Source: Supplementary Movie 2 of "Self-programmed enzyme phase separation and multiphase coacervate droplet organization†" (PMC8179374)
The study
Cell-free work on complex coacervation, the liquid-liquid phase separation of oppositely charged polymers, as a model for membraneless organelles. The authors mix the enzyme glucose oxidase (GOx, from Aspergillus niger) with a positively charged polysaccharide, DEAE-dextran, and test how the enzyme's own activity affects the mixture. GOx oxidises glucose to gluconolactone, which hydrolyses to gluconic acid and so can acidify unbuffered solution.

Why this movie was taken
It follows one glucose dose by microscopy, alongside turbidity measurements. The sample is GOx (0.40 mg/mL) and DEAE-dextran (0.064 mg/mL) adjusted to pH 10.2 and given 25 mM glucose, then sealed in a passivated glass capillary chamber. There are no cells and no fluorescent markers: this is a single greyscale optical microscopy view (×63 oil objective). Images were taken every 10 s for about 45 min; the printed clock reads min:s. Sample preparation took about 2 min after glucose addition; whether the clock includes this is not stated. Scale bar 10 µm.

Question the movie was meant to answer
Does the appearance of the mixture change over time after this glucose dose, and if droplets are seen, how do their number, size and shape vary?

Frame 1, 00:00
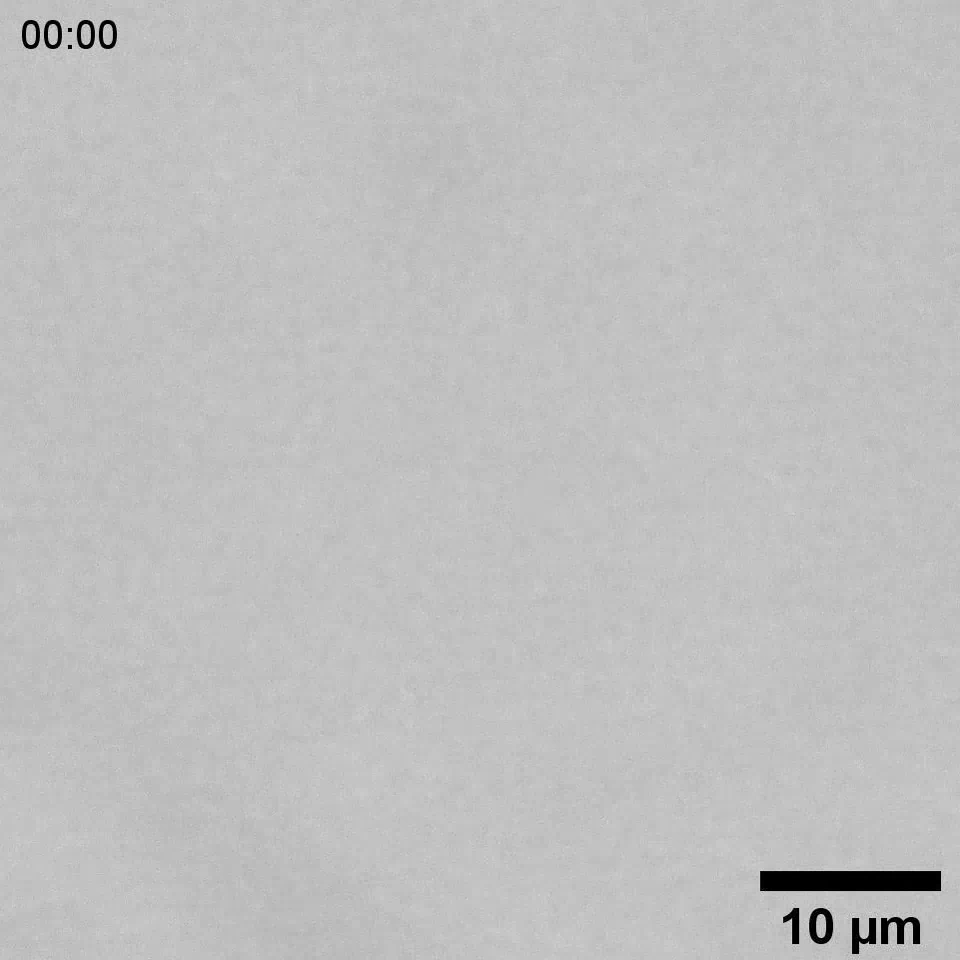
The mixture is a single, apparently uniform solution at this moment: the field shows only faint, grainy background, with no rounded, refractile bodies that would mark a dense polymer phase. Complexes smaller than the optical limit, or droplets outside the focal plane, could still be present.

The two partners are GOx, a flavoenzyme dimer with an acidic isoelectric point (about 4.2 in other work), and DEAE-dextran, whose amines carry positive charge when protonated. At pH 10.2 the enzyme should be strongly negative, but many of the polymer's tertiary amines should be neutral, so pairing is probably too weak to drive coacervation.

GOx oxidises glucose using its FAD cofactor and passes the electrons to O2, making H2O2 and gluconolactone, which hydrolyses to gluconic acid. In unbuffered solution this acid could recharge DEAE-dextran and let it condense with the enzyme; if the pH then fell towards GOx's isoelectric point, the enzyme would lose negative charge and droplets could dissolve. The experiment therefore probes whether catalysis can control its own phase separation. Dissolved O2, at roughly 0.25 mM in air-equilibrated water, is far scarcer than the 25 mM glucose, so the sealed chamber may limit how much acid forms. Nothing here yet shows that the pH has changed.

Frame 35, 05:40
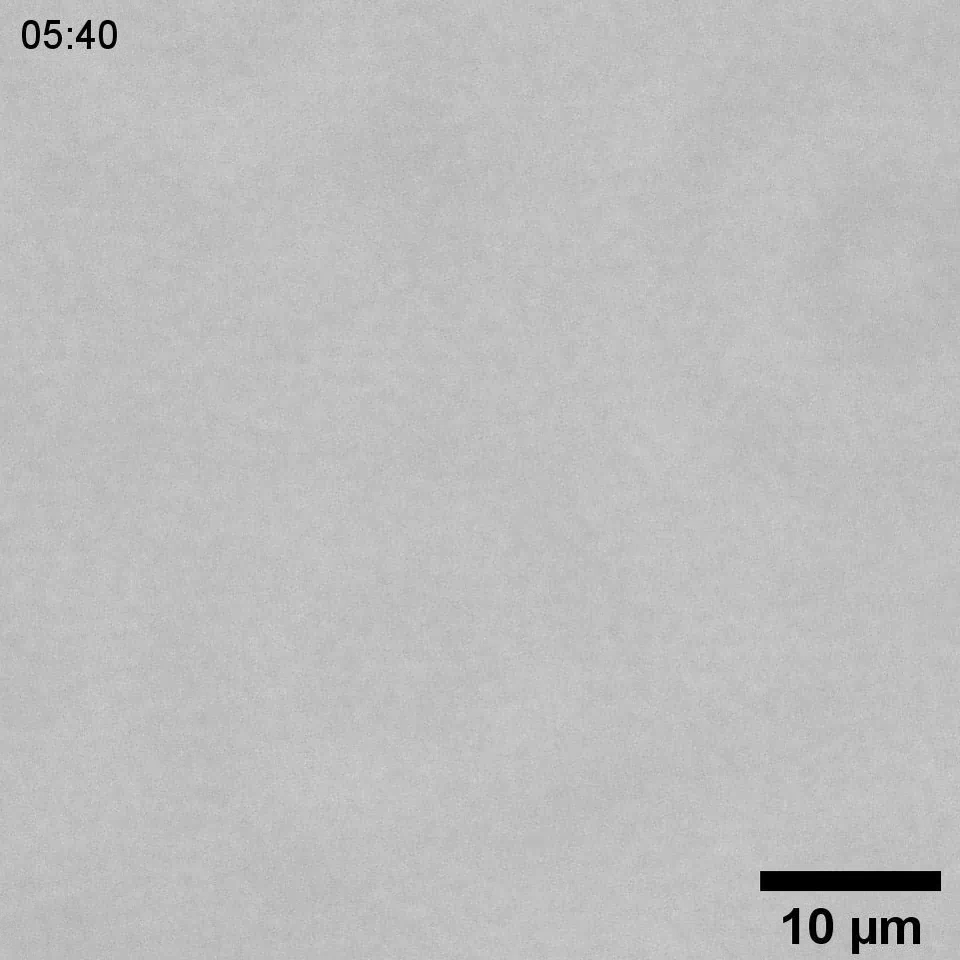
The GOx/DEAE-dextran mixture may already be condensing out of focus, although no sharp droplet forms in the focal plane in nearly six minutes. Three faint ring patterns appear one after another, at the top edge by about 03:10, near the right edge by 03:40 and below the centre by 03:50. Each then holds its place to within a few tenths of a micron, whereas a free micron-sized body would diffuse several microns in 10 s. They are therefore probably bodies that land on a chamber wall well away from the focal plane; a focus shift should have revealed all three at once. Settling coacervate droplets fit best, but stray particles would look the same.

If they are droplets, GOx has been active from early on. At pH 10.2 it probably works slowly, since its optimum in other work is near pH 5-6, while alkaline conditions should hydrolyse gluconolactone quickly, so oxidation is the likelier bottleneck. The first acid must neutralise about 0.16 mM hydroxide, as well as protonate amines on the polymer and enzyme, before DEAE-dextran gains enough charge to condense. Dissolved O2 alone could support roughly 0.25 mM acid, a similar amount, so the oxygen limit need not prevent a useful pH drop.

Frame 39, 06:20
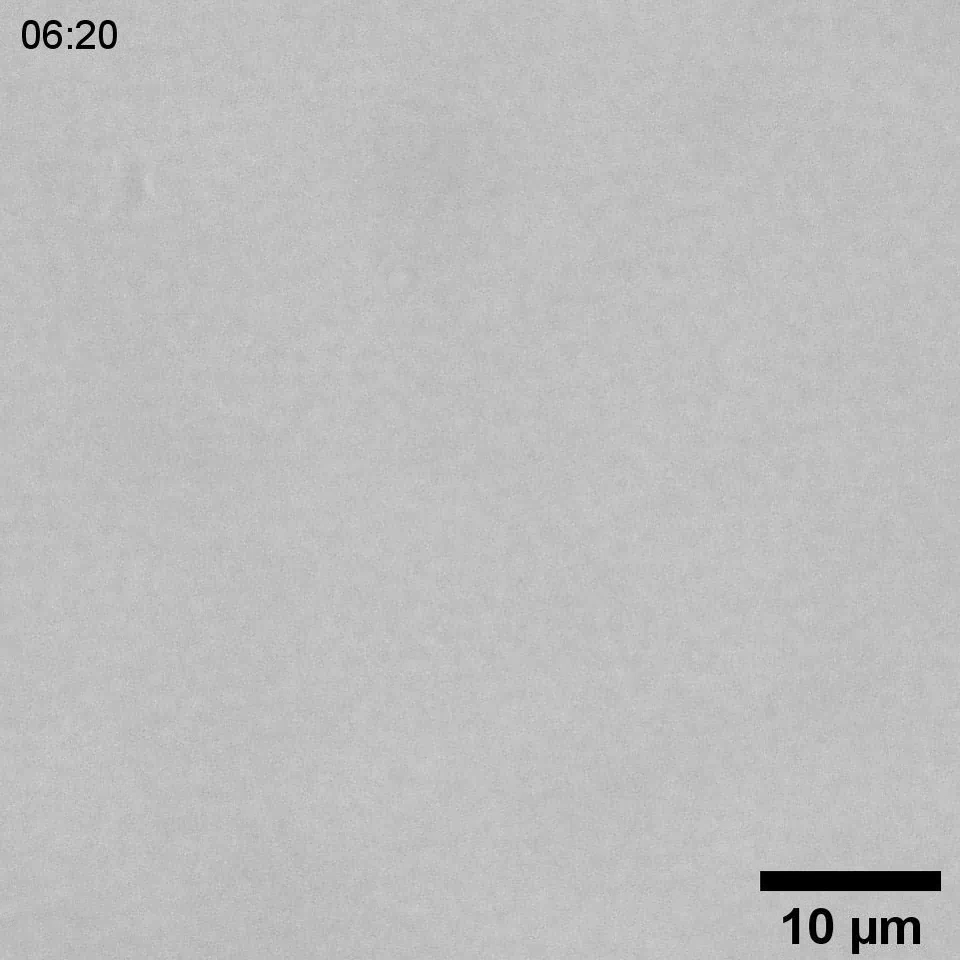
The mixture gives no clear new event here: the focal plane probably moves. The three ring patterns, steady until 05:50, spread at 06:00 and are all gone by 06:10. Wall-attached bodies would not all leave together, so these sources are probably still in place and simply too far out of focus to see.

A few small bodies pass through focus instead. Two faint specks, one fainter than the other, appear at 06:10, and at 06:20 there is one elongated body about 1 by 2 µm, with paired light and dark edges as expected where refractive index differs from the surrounding solution. None is seen in more than one frame. The elongated body lies roughly 25 µm from the brighter speck, too far for a micron-sized particle to diffuse in 10 s, so they are probably different bodies, unless flow carried one across. They could be suspended coacervate, in which case GOx has made enough acid to reprotonate some DEAE-dextran amines, but with so few, and one of them elongated, stray particles are at least as likely. Increasing numbers, round outlines and fusion would favour liquid droplets.

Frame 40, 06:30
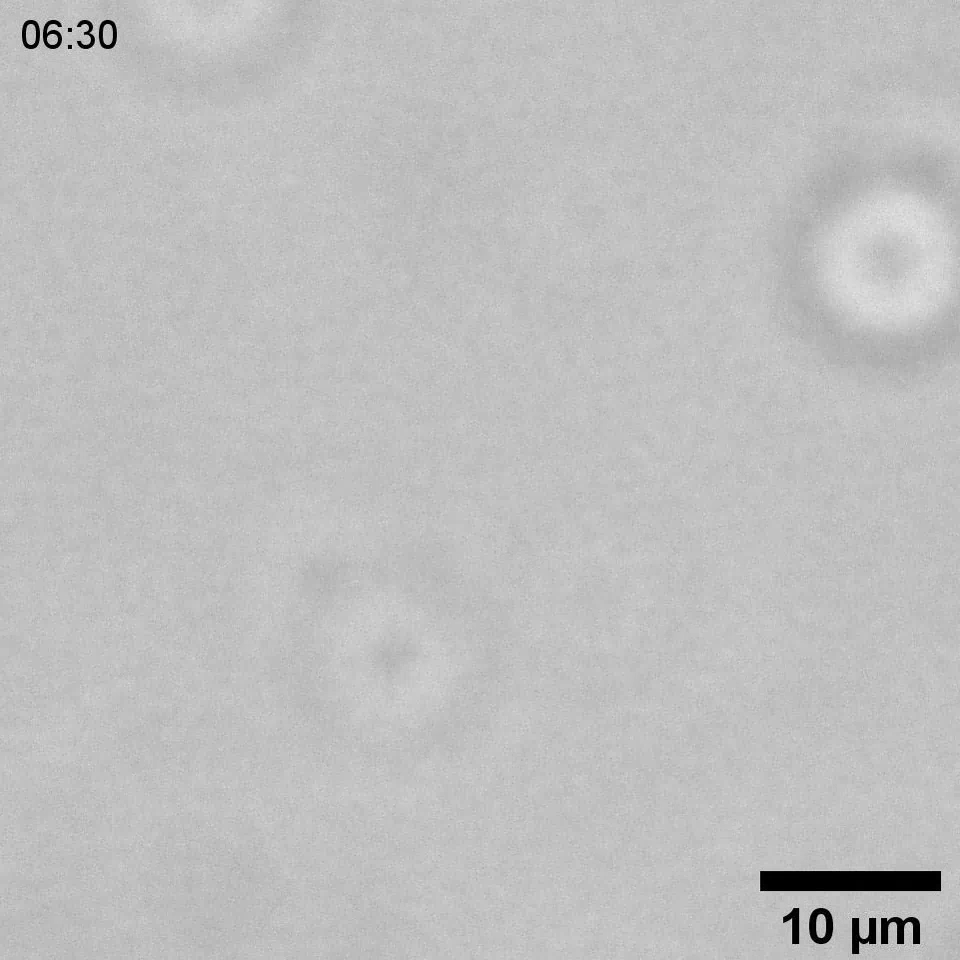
The mixture holds several refractile bodies at fixed places on a chamber wall, and the focal plane has now moved much closer to them. Three blurred ring patterns, one strong and two weaker, appear at once within about 0.6 µm of where the faint rings stood from 03:10-03:50 until 05:50; still fainter ones lie between them. The same bodies have therefore been there for about three minutes, so a dense GOx/DEAE-dextran phase was probably present and settling by 03:10-03:50. It did not form between 06:20 and now.

That timing makes chemical sense: building a droplet several microns wide from 0.40 mg/mL enzyme means emptying a surrounding volume tens of microns across, which cannot happen in 10 s. These bodies probably condensed in the bulk and sank, since a protein-rich phase should be denser than water.

Defocus widens each pattern, so the strongest bright ring, about 8 µm across, does not give the body's size, and roundness here does not prove it is liquid.

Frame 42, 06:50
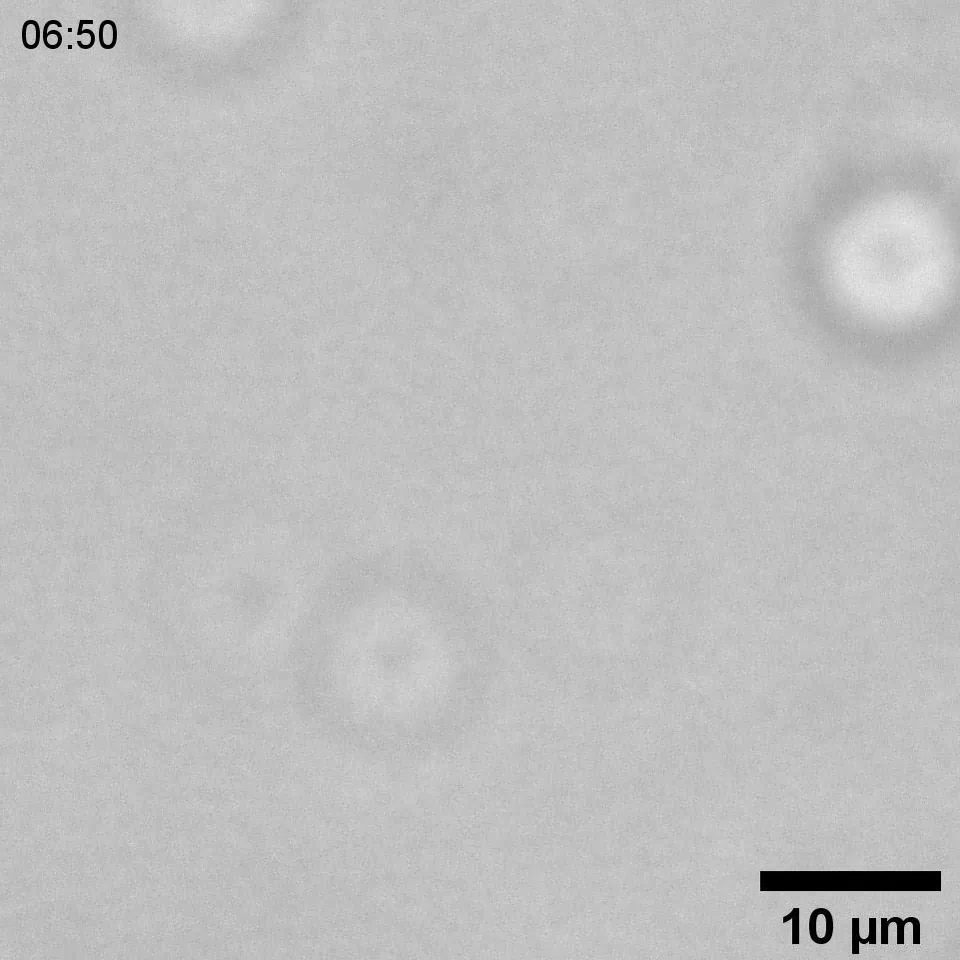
The refractile bodies are still holding their places, which again points to coacervate resting on or attached to a chamber wall rather than floating in the GOx/DEAE-dextran solution. All three remain, and the strongest shifts by less than about 0.5 µm in 20 s, whereas a free micron-sized sphere in water should diffuse several microns. Droplets that condensed in the bulk may have settled there; particles stuck to the glass would look similar.

Their rings tighten together and the dark centres fill in, as expected if the focal plane moves slightly closer to them, so this is not evidence of shrinkage or dissolution.

Beside the lower body, a much fainter shadow moves about 4 µm away by 06:40, then changes little; it may be a separate, freer body. No fusion is visible, so liquidity remains untested.

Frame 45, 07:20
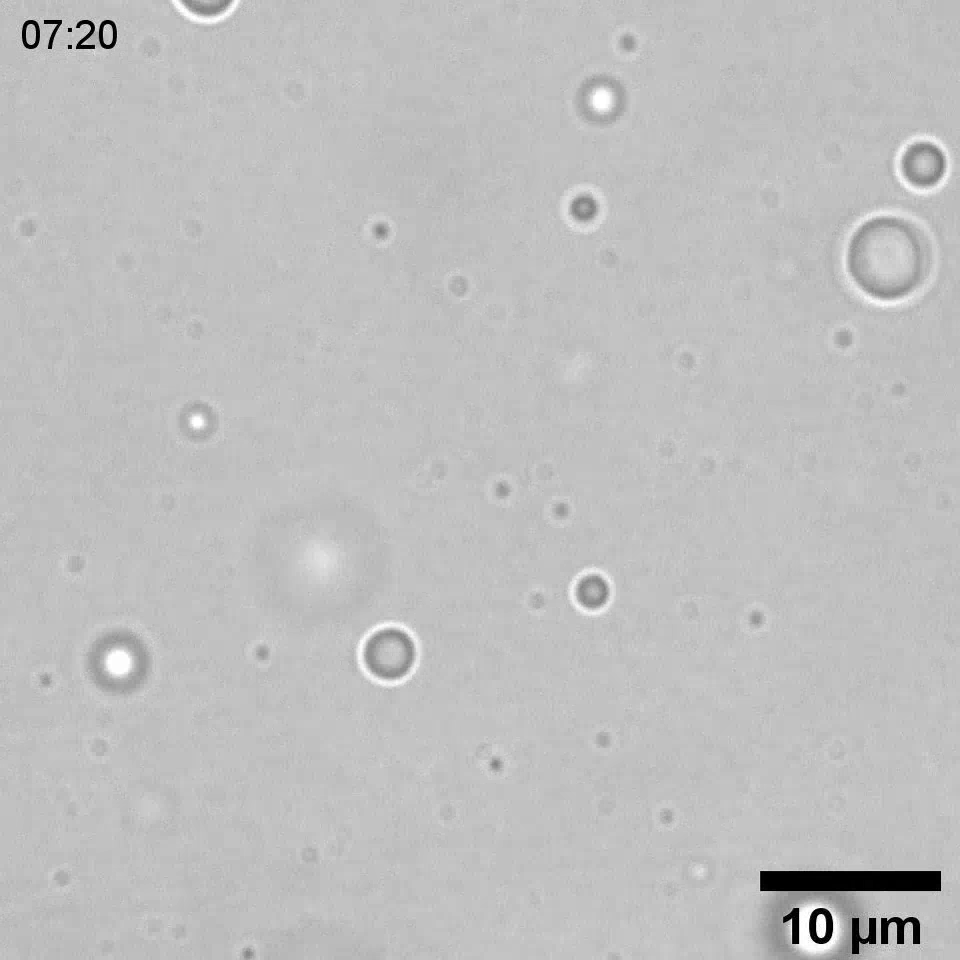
The mixture has clearly phase-separated into round, refractile bodies, almost certainly GOx/DEAE-dextran coacervate droplets gathered near a chamber wall. Refocusing in steps, by 07:00 and again by 07:20, reveals dozens of bodies, so their sudden appearance does not time nucleation. At least five sharp droplets sit where blurs already lay. The strongest blur, in place since 03:40, proves to be about 4.5 µm across, and the one below the centre, in place since 03:50, is about 2.8 µm. Condensation had therefore begun before 03:40, since droplets of this size must form and then reach the wall.

Smooth, circular outlines are what interfacial tension gives a liquid. The wide size range probably reflects unequal ages and earlier coalescence, although no fusion is visible. Many other bodies are only about 1 µm or less and faint; these could be small droplets or aggregate adsorbed on the glass. Bright-centred bodies probably lie at other heights, and one faint body moves about 4 µm between 07:00 and 07:10, so some material still seems suspended. Even a 4.5 µm sphere should drift more than 0.5 µm in 20 s if free, so wall contact remains likely.

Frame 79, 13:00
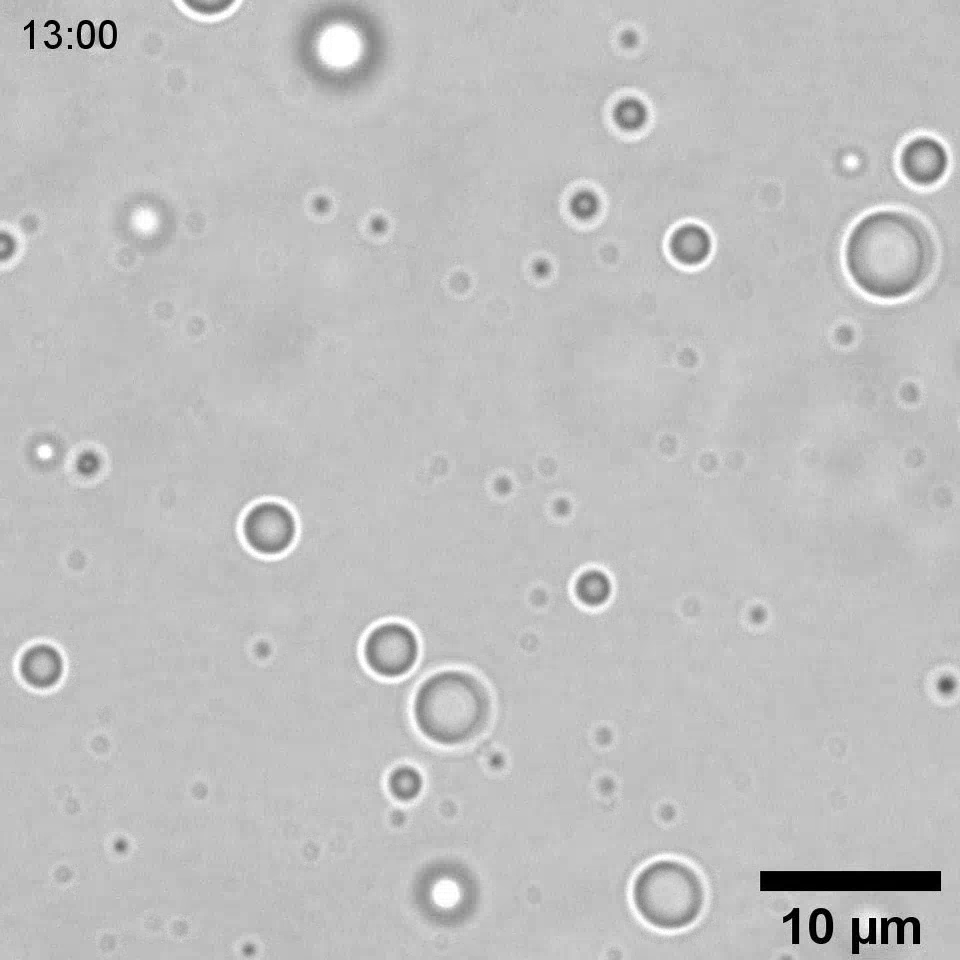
The coacervate phase is now collecting on the chamber wall as suspended droplets settle there. Sharply focused droplets wider than about 1.5 µm rise from about six to fifteen, several between 07:30 and 07:50 and another group between 11:10 and 13:00. Some of this arrival can be followed: a bright-centred body near the top at 07:20 lies sharp about 2 µm away at 07:30, and a ringed body at 12:00 probably becomes the sharp, roughly 2.8 µm droplet nearby. Broad blurs come and go meanwhile, so a suspended reserve remains, which supports my 07:20 reading of different heights.

Once landed, droplets barely move, but they widen slightly: three measured ones each gain about 0.1-0.2 µm in the whole interval, the largest from about 4.6 to 4.8 µm. Slow uptake of GOx and DEAE-dextran or slight spreading on the glass would explain this, though the gain is close to the optical limit. Two neighbours about 1 µm apart stay separate; pinning on the passivated glass would explain this, and fusion remains untested.

Nothing settled dissolves, so the pH probably still favours GOx/DEAE-dextran pairing. Rising numbers here need not mean new nucleation; older droplets sinking from above would look the same.

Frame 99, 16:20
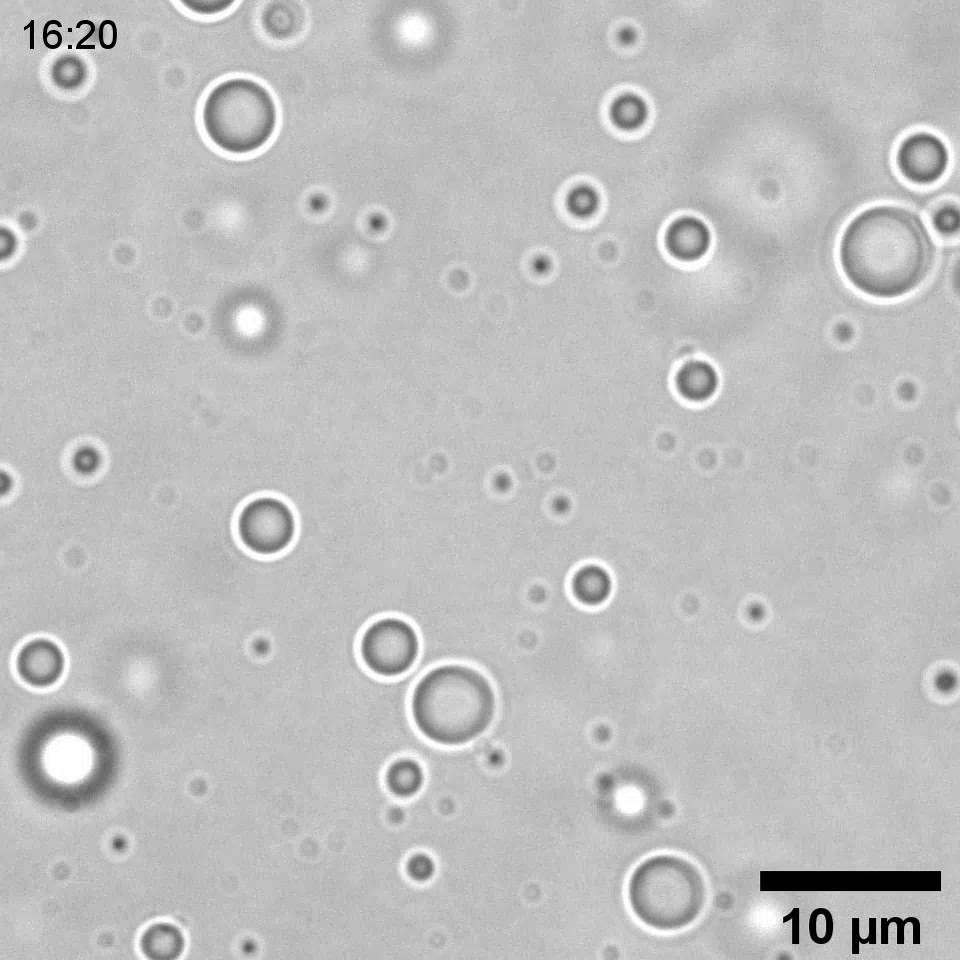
The coacervate phase is still landing on the wall, and droplets already there are slowly widening. Settled droplets wider than about 1.5 µm rise from roughly fifteen to twenty, including one about 4 µm wide by 14:10 and smaller ones by 14:20. Larger settled droplets widen by roughly 0.2-0.3 µm without visible fusion, faster than before 13:00, so they are probably taking up GOx and DEAE-dextran from the surrounding solution, perhaps as acid keeps protonating the polymer. A focus change is unlikely, because faint bodies fixed to the glass keep their appearance, but droplets flattening onto the glass would also look wider without gaining material. Nearby submicron bodies do not visibly shrink, so Ostwald ripening has no clear support.

Suspended bodies pass across settled droplets at 14:40 and 15:50 but leave them unmerged, probably because they are at different heights. A small arrival beside the largest droplet also stays separate. Nothing settled dissolves, so conditions still favour the dense phase.

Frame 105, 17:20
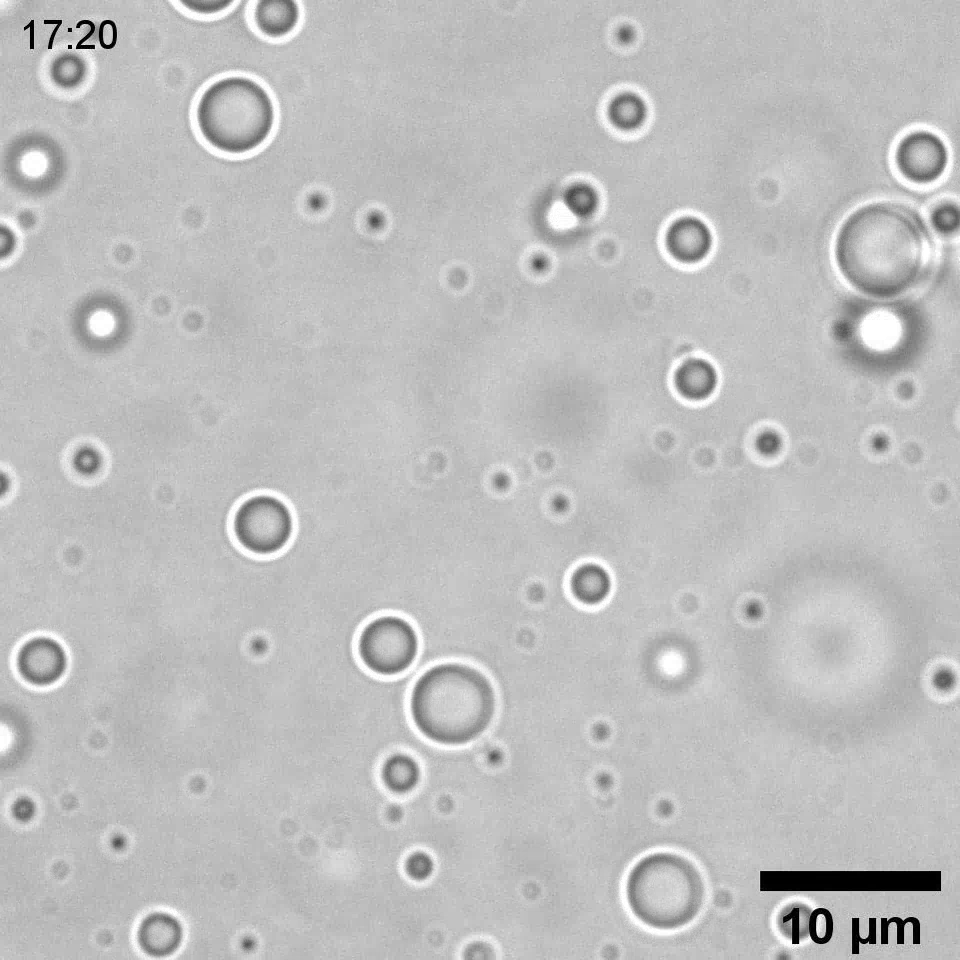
Droplets are still landing on the wall and sticking, while many suspended ones pass by without landing. The ringed body at the top at 16:20 is sharp by 16:30, about 2.4 µm wide and nearly in the same place, which strengthens the view that such bodies are droplets just short of the wall. A smaller droplet, about 1.3 µm, arrives by 16:50 and stays put. Others appear near the lower edges by 17:20.

By contrast, the strong bright-centred body at the lower left is gone within 10 s without landing there. Free micron-sized droplets should diffuse several microns in that time, perhaps helped by flow.

The largest droplet may have absorbed a suspended one. A bright-centred body overlaps its rim and the small droplet beside it at 16:30; by 16:40 that body is gone and the largest droplet is wider by about 0.17 µm, while four others gain no more than about 0.05 µm. That would match a droplet a little over 2 µm wide, but the contact is not caught and the rim on that side is doubled, which makes its width uncertain. At 16:40 suspended bodies overlap two other large droplets and leave them round and separate. Over the minute the other large droplets widen by only about 0.1 µm. The striped edge on the largest droplet at 17:20 is gone by 17:30, so it was another passer-by. Nothing settled dissolves.

